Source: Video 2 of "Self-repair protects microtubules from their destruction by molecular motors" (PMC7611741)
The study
The authors use purified proteins in vitro, with no cells, to examine how the mechanical work of moving molecular motors (kinesins and dyneins) affects the microtubules they act on, using microtubules whose lattice is mostly GDP-tubulin rather than chemically stabilised.

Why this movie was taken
It is a gliding assay. GFP-tagged human kinesin-1 is fixed to the glass of a flow cell, microtubules are laid on top, and ATP is added to activate the motors. The microtubules here have a GDP-tubulin central part and short GMPCPP-tubulin caps at both ends, which protect against depolymerisation from the ends; the frames are labelled "GTP tubulin". It is the counterpart of a movie of taxol- or GMPCPP-stabilised microtubules. No free tubulin is described as added in this condition. White signal is fluorescent tubulin (20% labelled). Single panel, epifluorescence, 20x objective, 37 °C, one image every 5 s for 15 min; the printed clock runs from 00:00 to 15:00 (min:s). Scale bar 100 µm.

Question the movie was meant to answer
How do microtubules with an unstabilised GDP lattice behave over 15 min on a surface of active kinesin-1?

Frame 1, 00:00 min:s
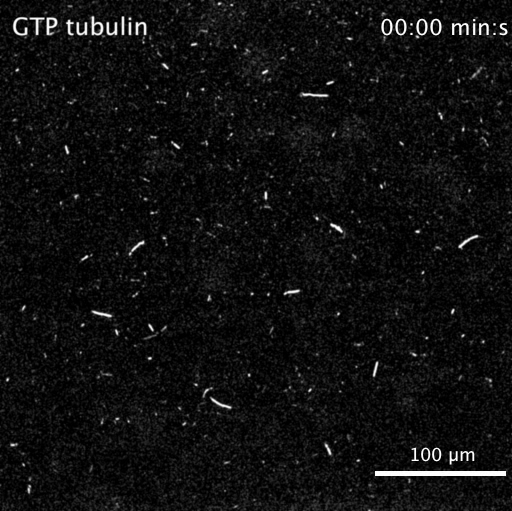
Kinesin-1 motors fixed to the glass hold a sparse population of microtubules that have no cell around them to repair or replace them. Each motor hydrolyses ATP to step toward a microtubule's plus end; because the motor is anchored, the filament slides instead, minus end leading, and many motors share each long filament. The central lattice is GDP-tubulin, which is strained and held together mainly by contacts between neighbouring dimers. GMPCPP caps, which barely hydrolyse their nucleotide, block the usual route of loss by depolymerisation from the ends. With no free tubulin described, a dimer lost from the shaft probably could not be replaced. The experiment therefore asks whether motor stepping alone can damage a lattice whose ends are protected.

At time zero about a dozen microtubules are clearly elongated, roughly 10–20 µm long, straight or gently curved, and continuous at this resolution, with no obvious gaps along their shafts. They lie in mixed orientations, as expected for filaments landing at random. Many more objects are only a few micrometres long or point-like; these may be short microtubules, cap or seed pieces, or fragments already broken by handling or early motor activity. One frame cannot show gliding, so whether the motors are already moving them remains open.

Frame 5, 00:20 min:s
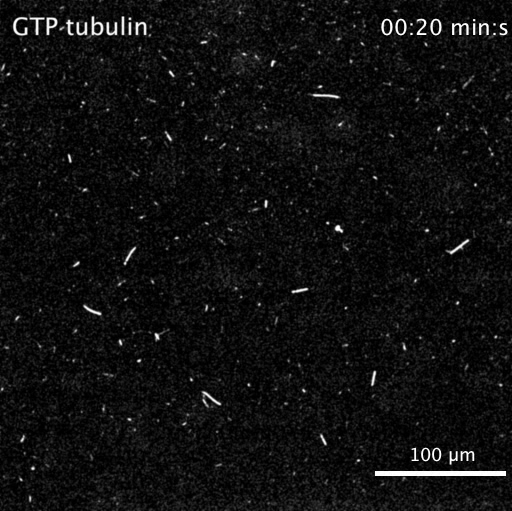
Kinesin-1 is already stepping, which settles the question left open at time zero: the long microtubules slide along their own axes in different directions, each presumably set by its polarity. Several advance about 7–9 µm in 20 s, or roughly 0.35–0.45 µm/s, and do so steadily, as expected when many motors share a filament. Some leading ends veer, so the shafts bend as they follow, probably because the free tip fluctuates before the next motor captures it.

Most long shafts keep nearly the same length and show no visible gaps, so any dimer loss so far is below this resolution. One microtubule is an exception: between 0 and 15 s its roughly 10 µm shaft collapses into a compact, intense spot that barely moves. The concentrated tubulin signal suggests folding or coiling rather than depolymerisation, perhaps because its front was pinned while motors behind kept pushing. Entanglement with a second filament is also possible.

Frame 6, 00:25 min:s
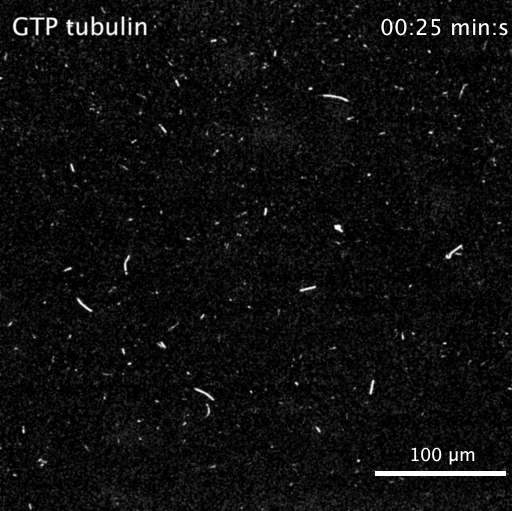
Kinesin-1 keeps the microtubules sliding, and motor work is visibly deforming some shafts without breaking them. Filaments of every orientation have moved about 7–8 µm since 00:20, more than three times their usual 2 µm in 5 s. All of them jumping together, each along its own axis, points to a longer pause between these two images (roughly 18 s at 0.4 µm/s) rather than a burst of motor speed or stage drift.

One 15 µm shaft bends sharply mid-length, probably because its tip was captured by motors in a new direction. Another, on the scale-bar side, advances about 7 µm at its rear but less at its front, where it thickens into a small fold. A short, dim microtubule glided in from ahead, reached this tip at 00:20 and now lies on the other side of the shaft, so the side strand is a separate filament crossing it. The tip may have been lifted or tangled by that meeting while motors kept pushing from behind, though the timing alone does not prove it. A close pair slides apart in opposing directions, so these are probably separate microtubules of opposite polarity rather than a split shaft.

The collapsed spot stays put. Most long filaments keep their length, so lattice breakdown is not yet evident.

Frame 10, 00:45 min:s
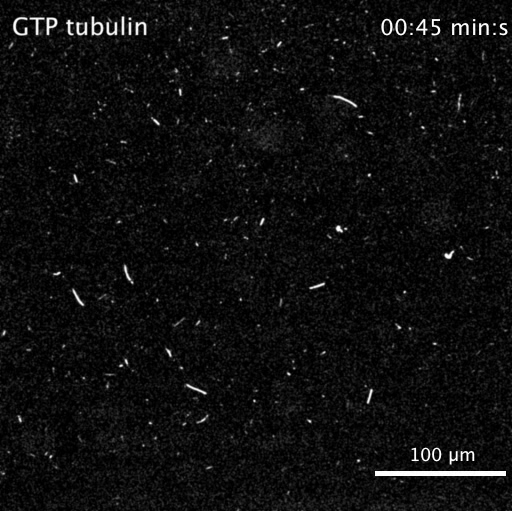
Kinesin-1 keeps transporting free microtubules steadily, while motor pushing crumples one whose front has jammed. Free filaments advance about 7–8 µm in these 20 s, near 0.4 µm/s, the same pace as over the first 20 s. Their lengths hold within measurement error. One straightens mid-shaft as its body follows the path set by its leading tip.

In the jammed microtubule, the rear travels about 8 µm, as fast as free filaments, while the front stays put and thickens into a bright knot with a short tail. Motors probably feed the shaft into a fold at a pinned tip; depolymerisation would not concentrate tubulin there. The short, dim microtubule that crossed this tip glides on along a steady path at about 0.4 µm/s, so it is not a fragment of the jammed shaft, and it no longer touches the fold. Whatever holds the tip now is probably on the surface or in the fold itself.

A dim notch persists just behind one leading end. It could be a cap–lattice junction or missing tubulin, but it does not clearly widen.

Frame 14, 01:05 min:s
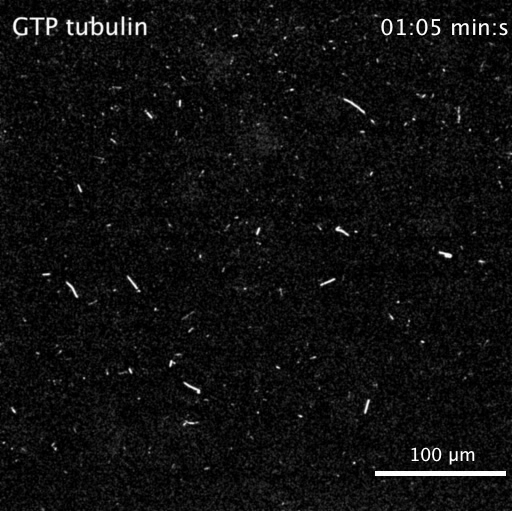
Kinesin-1 still carries intact microtubules without visible damage, and two compacted shafts partly re-extend, so crumpling under motor force is at least partly reversible. The long-collapsed spot pays out a shaft of roughly 9–10 µm by 01:05. The jammed knot first draws in its short tail, then extends in a different direction. Tubulin was therefore folded rather than lost. Motors probably captured a loose end and pulled it out, helped by elastic recoil, although overlapping filaments separating could look similar.

Free filaments advance about 8–9 µm in 20 s and keep their lengths. The dim notch travels with its filament without widening, so it belongs to that structure and is not a growing gap.

A short microtubule, about 6 µm long, becomes hooked, then resolves into a shorter bright piece and a fainter one beside it. It could have snapped at a bend, but a crossing filament gliding off would look the same, so breakage is unproven.

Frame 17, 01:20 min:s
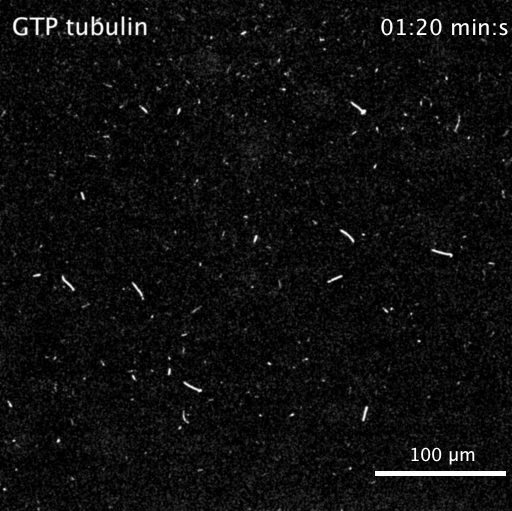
Kinesin-1 now jams another long microtubule while unpacking two that had crumpled, so shafts are passing in and out of a folded state with no clear lattice loss. One filament's front stops and its rear keeps coming at about 0.4 µm/s. Its visible length falls from roughly 19 to 12 µm as a bright knot grows at the front, which indicates motor-driven buckling rather than shortening from the end. A short piece ahead glides on, so it is not a fixed obstacle; whether it ever belonged to this filament is unclear.

The knot nearest the scale-bar side runs in reverse: it shrinks in place as its shaft extends from about 10 to 16 µm. The advancing tip covers about 5–6 µm in 15 s, matching free gliding, so motors are probably pulling the shaft out; elastic recoil alone would not need to match that speed. Another shaft loses its rear hook and glides on.

Free microtubules move about 6 µm and keep their lengths, while one long shaft barely moves, perhaps held at its ends.

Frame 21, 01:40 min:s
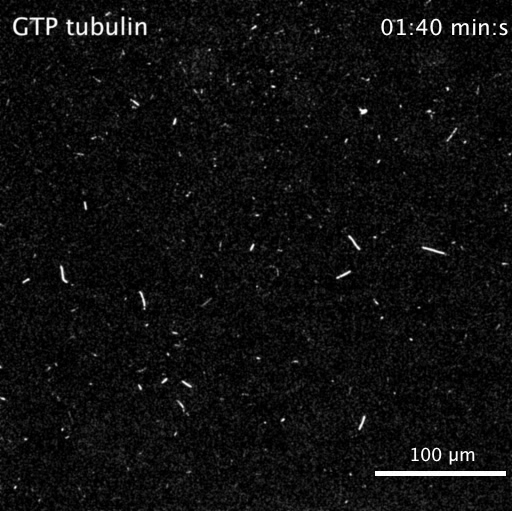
A nearly stationary microtubule, probably the held shaft noted earlier, now gives the first strong evidence of lattice failure under kinesin-1. It stays about 14–16 µm long through 01:35. Within the next 5 s it drops to about 10 µm as its trailing third disappears, including the bright rear tip, leaving no new knot or obvious daughter fragment. Folding would have concentrated the tubulin. A net loss near 0.9 µm/s instead suggests that a GDP-tubulin end was exposed near the rear, by a lost cap or a break, and is depolymerising; a severed piece could also have detached into solution. At the same moment the leading end, still for the previous half minute, begins to advance. Opposing motor strain or accumulated dimer loss might explain the failure, but neither is resolved here.

The microtubule that jammed last shows the contrast: its rear advances at about 0.4 µm/s until almost the whole shaft is packed into an intense knot. Nearest the scale-bar side, the extending shaft finishes unfolding and glides off about 18 µm long. Other free filaments, including one bent into an L, largely keep their lengths, so failure remains local.

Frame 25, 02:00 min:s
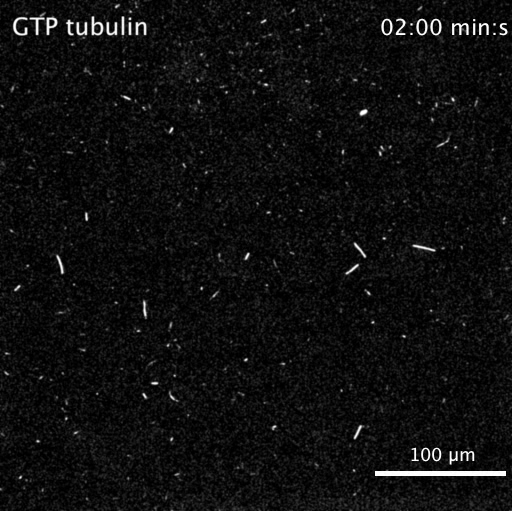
Kinesin-1 now carries away a microtubule that is disassembling from behind, the one that lost its trailing third just before 01:40. Its leading end, now free, advances at about 0.35–0.4 µm/s, while its trailing end retracts and the shaft shrinks from about 10 to 7, 5 and then 2 µm by 01:55. Only a faint gliding speck remains at 02:00, and no knot or daughter piece forms. This supports depolymerisation over folding and makes simple detachment less likely. The trailing end should be the plus end, so a break or a lost rear cap probably exposed GDP-tubulin there. The average loss, near 0.5 µm/s, is what rapid disassembly of a GDP lattice would look like; the speck may be the leading GMPCPP cap. Resumed gliding suggests the lost rear segment had been holding the filament back.

A short neighbour and most long microtubules keep their lengths, so this is not general bleaching or lattice failure. The L-shaped shaft straightens as it glides, and the recently jammed filament stays tightly packed.

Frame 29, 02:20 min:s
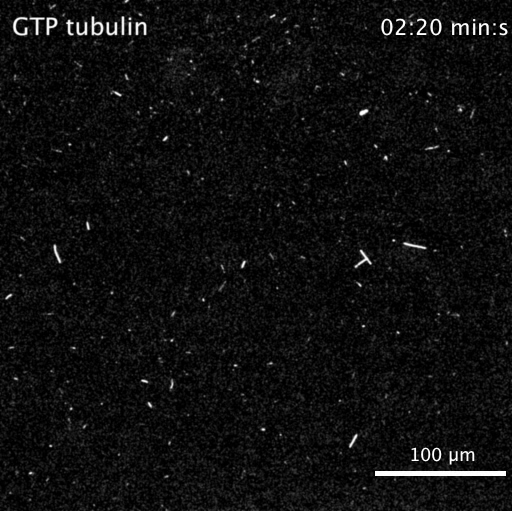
A second long microtubule now disassembles while kinesin-1 is still carrying it, so lattice failure is no longer a single case. It is about 13 µm long at 02:00, then roughly 10 µm at 02:05 and 5 µm at 02:10; by 02:15 no shaft is visible. Its leading end keeps advancing at about 0.35 µm/s while its rear retracts about three times faster, giving a net loss near 0.7–0.9 µm/s. Tubulin does not gather in a knot and no daughter glides off, so this fits depolymerisation from an exposed GDP-tubulin end, presumably the trailing plus end. The filament was gliding freely, so failure does not require visible jamming. Whether its rear cap was lost or the shaft broke just ahead of it is not resolved.

Other long microtubules glide 7–8 µm and keep their lengths. One filament's tip runs into the flank of another, forming a T; it looks slightly shorter, probably through overlap. The packed filament stays immobile and bright.

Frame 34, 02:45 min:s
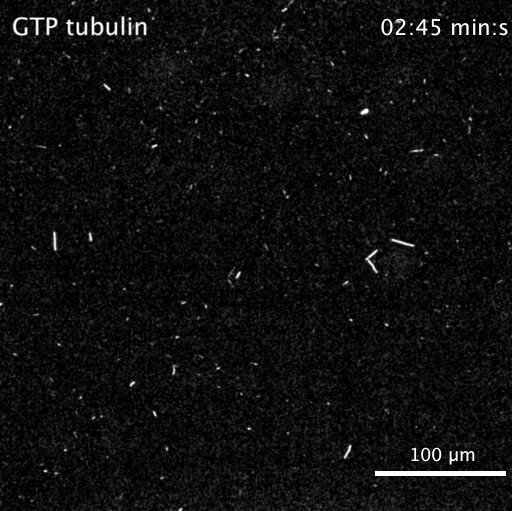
Kinesin-1 carries two long microtubules through a crossing without breaking or jamming either one, so contact between filaments is not enough to destroy a GDP lattice. The filament whose tip met the other's flank passes over or under it, making an X by 02:25–02:30, and by 02:45 lies entirely on the far side. It advances about 10 µm (0.4 µm/s), while its partner slides about 9 µm. They remain roughly 10 and 12 µm long, which supports overlap, not tubulin loss, as the reason for the earlier apparent shortening. Motors bound on both sides of the crossing probably keep each shaft moving while the other lifts slightly off the glass.

The other long microtubules glide about 9–10 µm and keep their lengths; one straightens along its path. No new disassembly is evident, so failure looks sporadic rather than synchronous, as expected if lattice damage or cap loss occurs by chance in individual filaments. The packed filament remains stuck.

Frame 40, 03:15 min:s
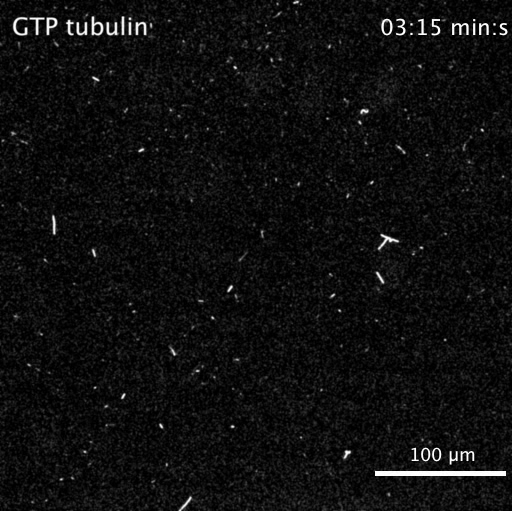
The packed microtubule is probably starting to lose tubulin, while kinesin-1 keeps moving undamaged shafts at about 0.4 µm/s. Its knot stays compact and bright through 03:05, then within 10 s dims to a thin curled piece about 6 µm across. Simple unfolding should have paid out a long shaft, as the earlier knots did, and none appears. Depolymerisation of a break or exposed end inside the fold fits better, though loops lifting out of focus remain possible.

Motors are also deforming other shafts. Next to the scale bar, a filament about 11 µm long compacts to roughly 6 µm with a bright knob, so it is probably folding. The longest shaft's rear outpaces its front: it shortens from about 17 to 14 µm and grows a small side spur, a likely buckle. One filament from the earlier crossing now meets this shaft, forming a T, but the spur appears at about first contact, so collision may not be its cause.

Both crossed filaments stay about 10 µm long after separating, so the crossing left no visible damage.

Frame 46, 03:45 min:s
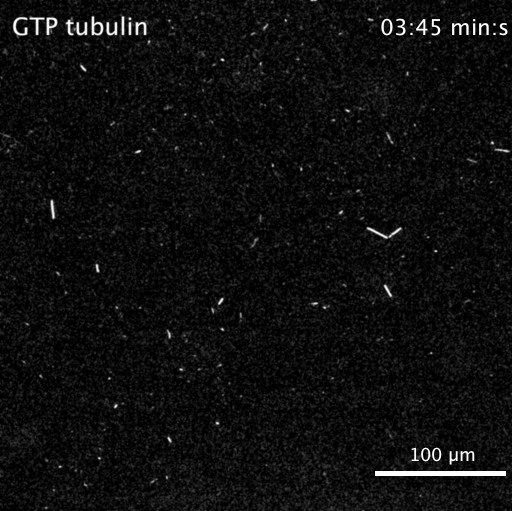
Lattice failure now reaches shafts that kinesin-1 had already folded as well as one it was carrying freely, so jamming and breakdown may be linked, though jamming is not required. The packed microtubule's curled remnant persists to 03:20, shrinks to a small blob at 03:25 and leaves only specks by 03:30. Its signal falls by similar steps every 5 s, which strengthens the case for depolymerisation inside the fold. The folded filament next to the scale bar holds to 03:25, is a short stub at 03:30 and a speck at 03:35, and is gone by 03:40 without paying out a shaft. Sharp bending probably opens the lattice: in other kinesin-1 buckling assays, breaks usually fall where curvature is highest [PMC13159159]. Neither break is resolved here. At the lower edge, a gliding filament about 16 µm long at 03:25 keeps advancing at its front while its rear retracts, leaving about 10 µm at 03:30 and 6 µm at 03:35 before it vanishes by 03:40, fitting loss from an exposed GDP-tubulin end.

The longest shaft instead recovers: its side spur disappears and it returns to about 18 µm, so that buckle was reversible. The filament that met it crosses over or under and leaves at about 0.4 µm/s, still about 10 µm long.

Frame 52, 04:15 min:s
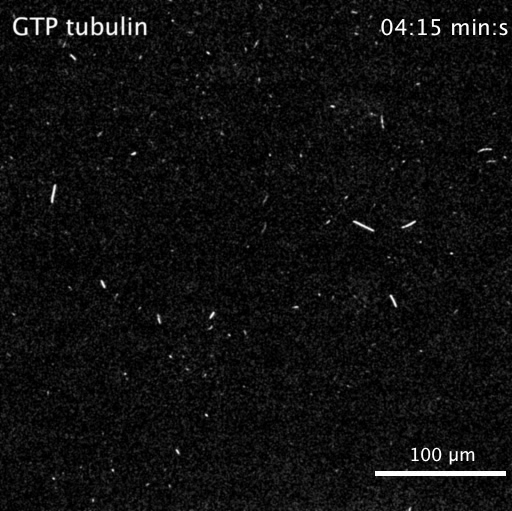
Kinesin-1 transports every clearly trackable long microtubule through these 30 s without further lattice failure, so breakdown remains sporadic rather than advancing through all shafts together. The longest filament and the one that crossed it move apart by about 12 µm each, near 0.4 µm/s, and stay roughly 17 and 11 µm long. The recovered buckle and the crossing therefore left no damage that has spread to a visible break within this time. The long filament on the opposite side of the field also keeps its length, about 13 µm, while its path turns slightly.

Toward the right edge, a speck glides across a long shaft around 03:55–04:00 and neither stops; a fainter short filament slides past in the opposite direction. One filament of about 10 µm lags, near 0.3 µm/s, without shortening or folding, perhaps because fewer motors engage it or something drags on it.

Fewer long shafts remain than at the start, partly through disassembly and probably also through gliding out of view.

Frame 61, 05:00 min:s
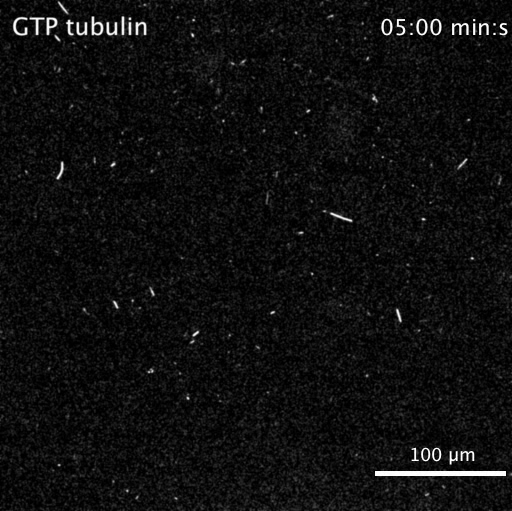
Kinesin-1 carries one more GDP-lattice microtubule to failure, and this time the leading side is lost first. The filament that had crossed the longest shaft is still about 11 µm long at 04:20, roughly 5 µm at 04:30 and a bright speck by 04:40. Its trailing end advances near 0.4 µm/s throughout, and the speck continues at that speed to 05:00, so it is probably the rear GMPCPP cap. A break toward the front, followed by shrinkage from a newly exposed minus end, fits best; the break itself is unresolved. Failure therefore isn't confined to the trailing side. Crossing damage that took time to spread can't be excluded, although its former partner glides on intact, about 18 µm long.

Farther up, a fainter filament compacts to a small clump between 04:50 and 05:00, by folding or disassembly. Other long shafts keep their lengths, including the slow one (still near 0.3 µm/s), and another long filament glides into view.

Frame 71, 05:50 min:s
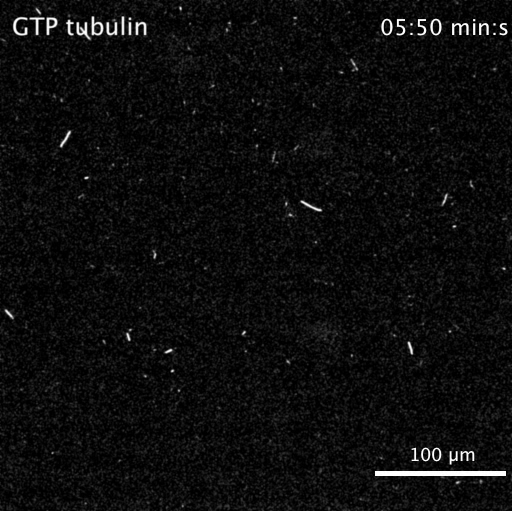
Kinesin-1 carries every clearly trackable long microtubule through these 50 s without new lattice failure. The longest shaft stays near 17 µm, the curved one on the opposite side of the field near 13 µm, and two others roughly 9–11 µm. Two of them turn as they glide, with the body following the leading tip, so modest bending does not break these lattices.

The fainter filament that compacted just before 05:00 re-extends by 05:25 and glides off about 10 µm long, so it had folded, not disassembled. Motors probably recaptured a loose end and pulled it out. The speck ahead of the longest shaft veers away, so it is probably a separate short microtubule.

Gliding runs near 0.4 µm/s until 05:40, then filaments heading in different directions all cover about twice the expected distance by 05:50. Stage drift cannot explain that; an irregular frame interval is likelier than a sudden motor speed-up.

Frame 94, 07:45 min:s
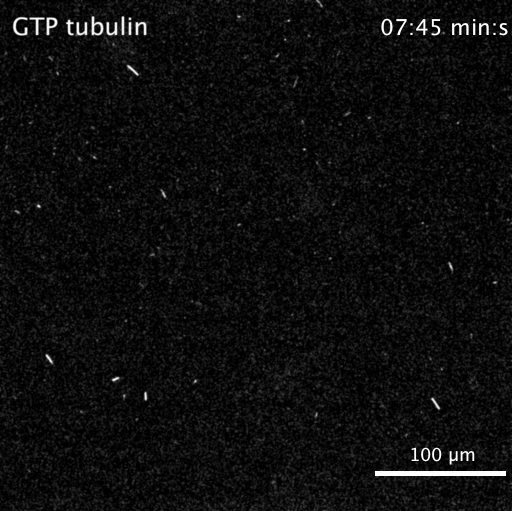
Kinesin-1 now visibly breaks a GDP-lattice microtubule: the longest shaft, straight and gliding, opens mid-shaft and disassembles from both sides of the gap. At 06:10 it is still continuous and about 17 µm long, perhaps slightly dimmer just past its middle. At 06:15 a gap of about 2–3 µm separates a leading piece of roughly 9 µm from a trailing piece of roughly 5 µm. The outer ends keep advancing while the two broken ends retract. The trailing piece is a speck by 06:20 and gone by 06:25; the leading piece shrinks at about 0.5 µm/s and is a faint speck by 06:30. Minus ends lead, so the break exposed a plus end on the front piece and a minus end on the rear one, and both lose tubulin, as expected of uncapped GDP lattice. The break needed neither a jam nor a sharp bend at that moment; nothing links it to the earlier, recovered buckle.

The curved shaft on the opposite side takes the other route: its front stops at about 06:20 and it packs into a bright knot. It holds most of its tubulin until 06:45, then falls apart into specks at 06:50 and fades within about 10 s, while one small piece glides away. Folding therefore again precedes tubulin loss.

Survivors of roughly 5–12 µm average 0.4 µm/s, and two short ones cross unharmed near 06:50. Longer shafts have more GDP lattice and engage more motors, which probably raises their chance of failing, though the sample is small.

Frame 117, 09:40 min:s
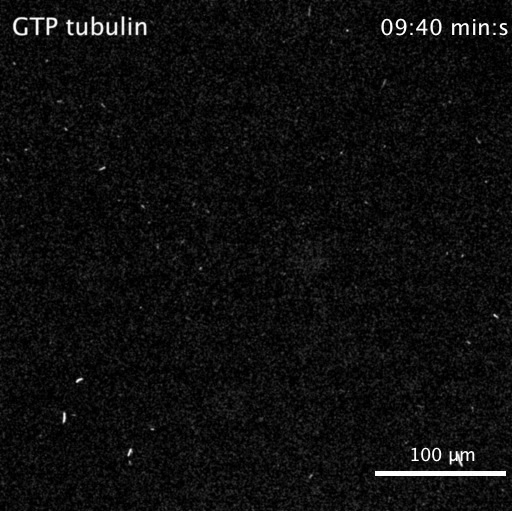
Kinesin-1 now works on a depleted population, and one more of the longer GDP-lattice microtubules fails while being carried. The upper-left shaft is straight, gliding and about 12 µm long until 08:00. It then shortens to about 10, 8, 6 and 4 µm over the next 20 s, and only a faint speck is left at 08:25. Its front keeps advancing at about 0.4 µm/s while its rear retracts toward it, a net loss near 0.4 µm/s. That fits depolymerisation from an exposed trailing end, presumably the plus end, after cap loss or a break close to the rear. It rules out simple detachment for most of the shaft. No knot forms and nothing was jamming it.

The lower-right filament stays about 10 µm long and averages 0.4 µm/s, as do two lower-left ones of roughly 6–8 µm, so length alone doesn't decide failure.

A short lower-left microtubule travels one way until 09:00, appears as a compact spot at 09:20, then re-extends and has moved partly backward by 09:40. Kinesin-1 cannot reverse its stepping direction, so the filament probably swung around: its tip curled, or it pivoted on few motors, before being recaptured. Its survival shows that compaction need not end in lattice loss.

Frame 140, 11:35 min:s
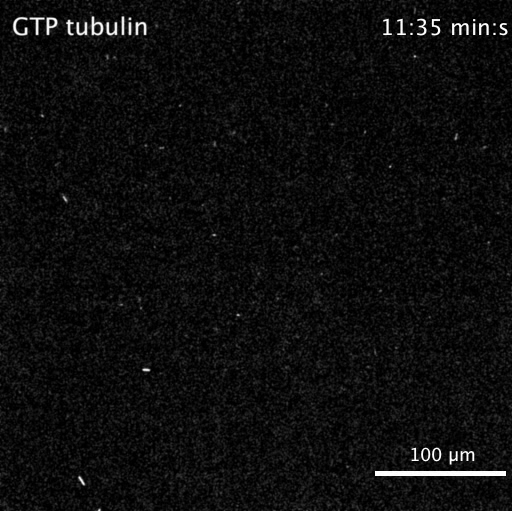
Kinesin-1 carries the few remaining longer microtubules through almost two minutes without a visible lattice failure, so the field now empties by transport rather than disassembly. The approximately 10 µm filament beside the scale bar glides intact across the lower edge around 10:55, and a shorter one leaves on the right. Three lower-left microtubules of about 6–8 µm each travel about 50 µm and keep their lengths; one is now crossing the lower edge. Another short filament farther up turns from sideways to downward travel without shrinking.

These survivors are probably a selected population: less GDP lattice and fewer engaged motors would make damage less likely, although chance could explain so few failures. Many specks still glide, probably short microtubules or GMPCPP cap pieces, so the motors remain active.

Filaments heading in different directions all cover about 13 µm between 10:40 and 10:55, about twice the expected distance, which again points to a timing gap; gliding is otherwise near 0.35–0.4 µm/s.

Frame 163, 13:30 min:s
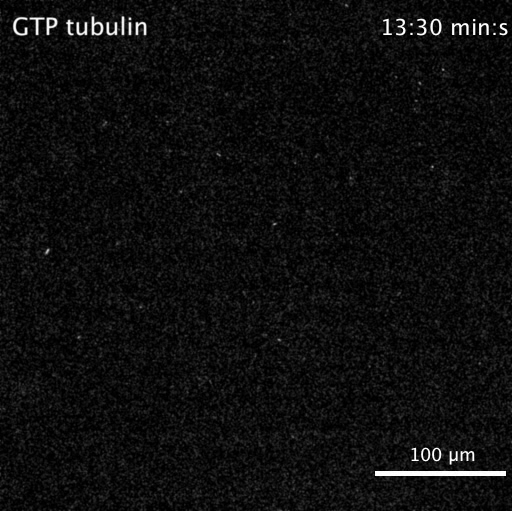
Even a short microtubule can disappear on active kinesin-1, so the survivors I described as probably selected are not permanently safe. The lower-left filament glides sideways at about 0.35–0.4 µm/s and holds its length and brightness, roughly 5–6 µm, through 13:20, tilting only slightly. At 13:25 it is about 1.5 µm shorter and nearly a third of its signal is gone, lost from the rear while the front still advances; at 13:30 nothing is left, far from any edge. The shortening fits depolymerisation from an exposed trailing end after cap loss or a break. The last few micrometres go within one 5 s step, faster than most losses seen so far, so the remaining stub may have detached, because so short a filament is held by few motors. No cap remnant stands out, though a small one could be lost in the noise.

Its longer neighbour instead glides intact across the lower edge around 12:50. Farther up, the other short filament survives at about 5 µm while repeatedly changing heading, probably because its free tip swings between few motor contacts. Its persistence argues against bleaching or general motor failure. No long shaft remains, only this filament and faint specks.

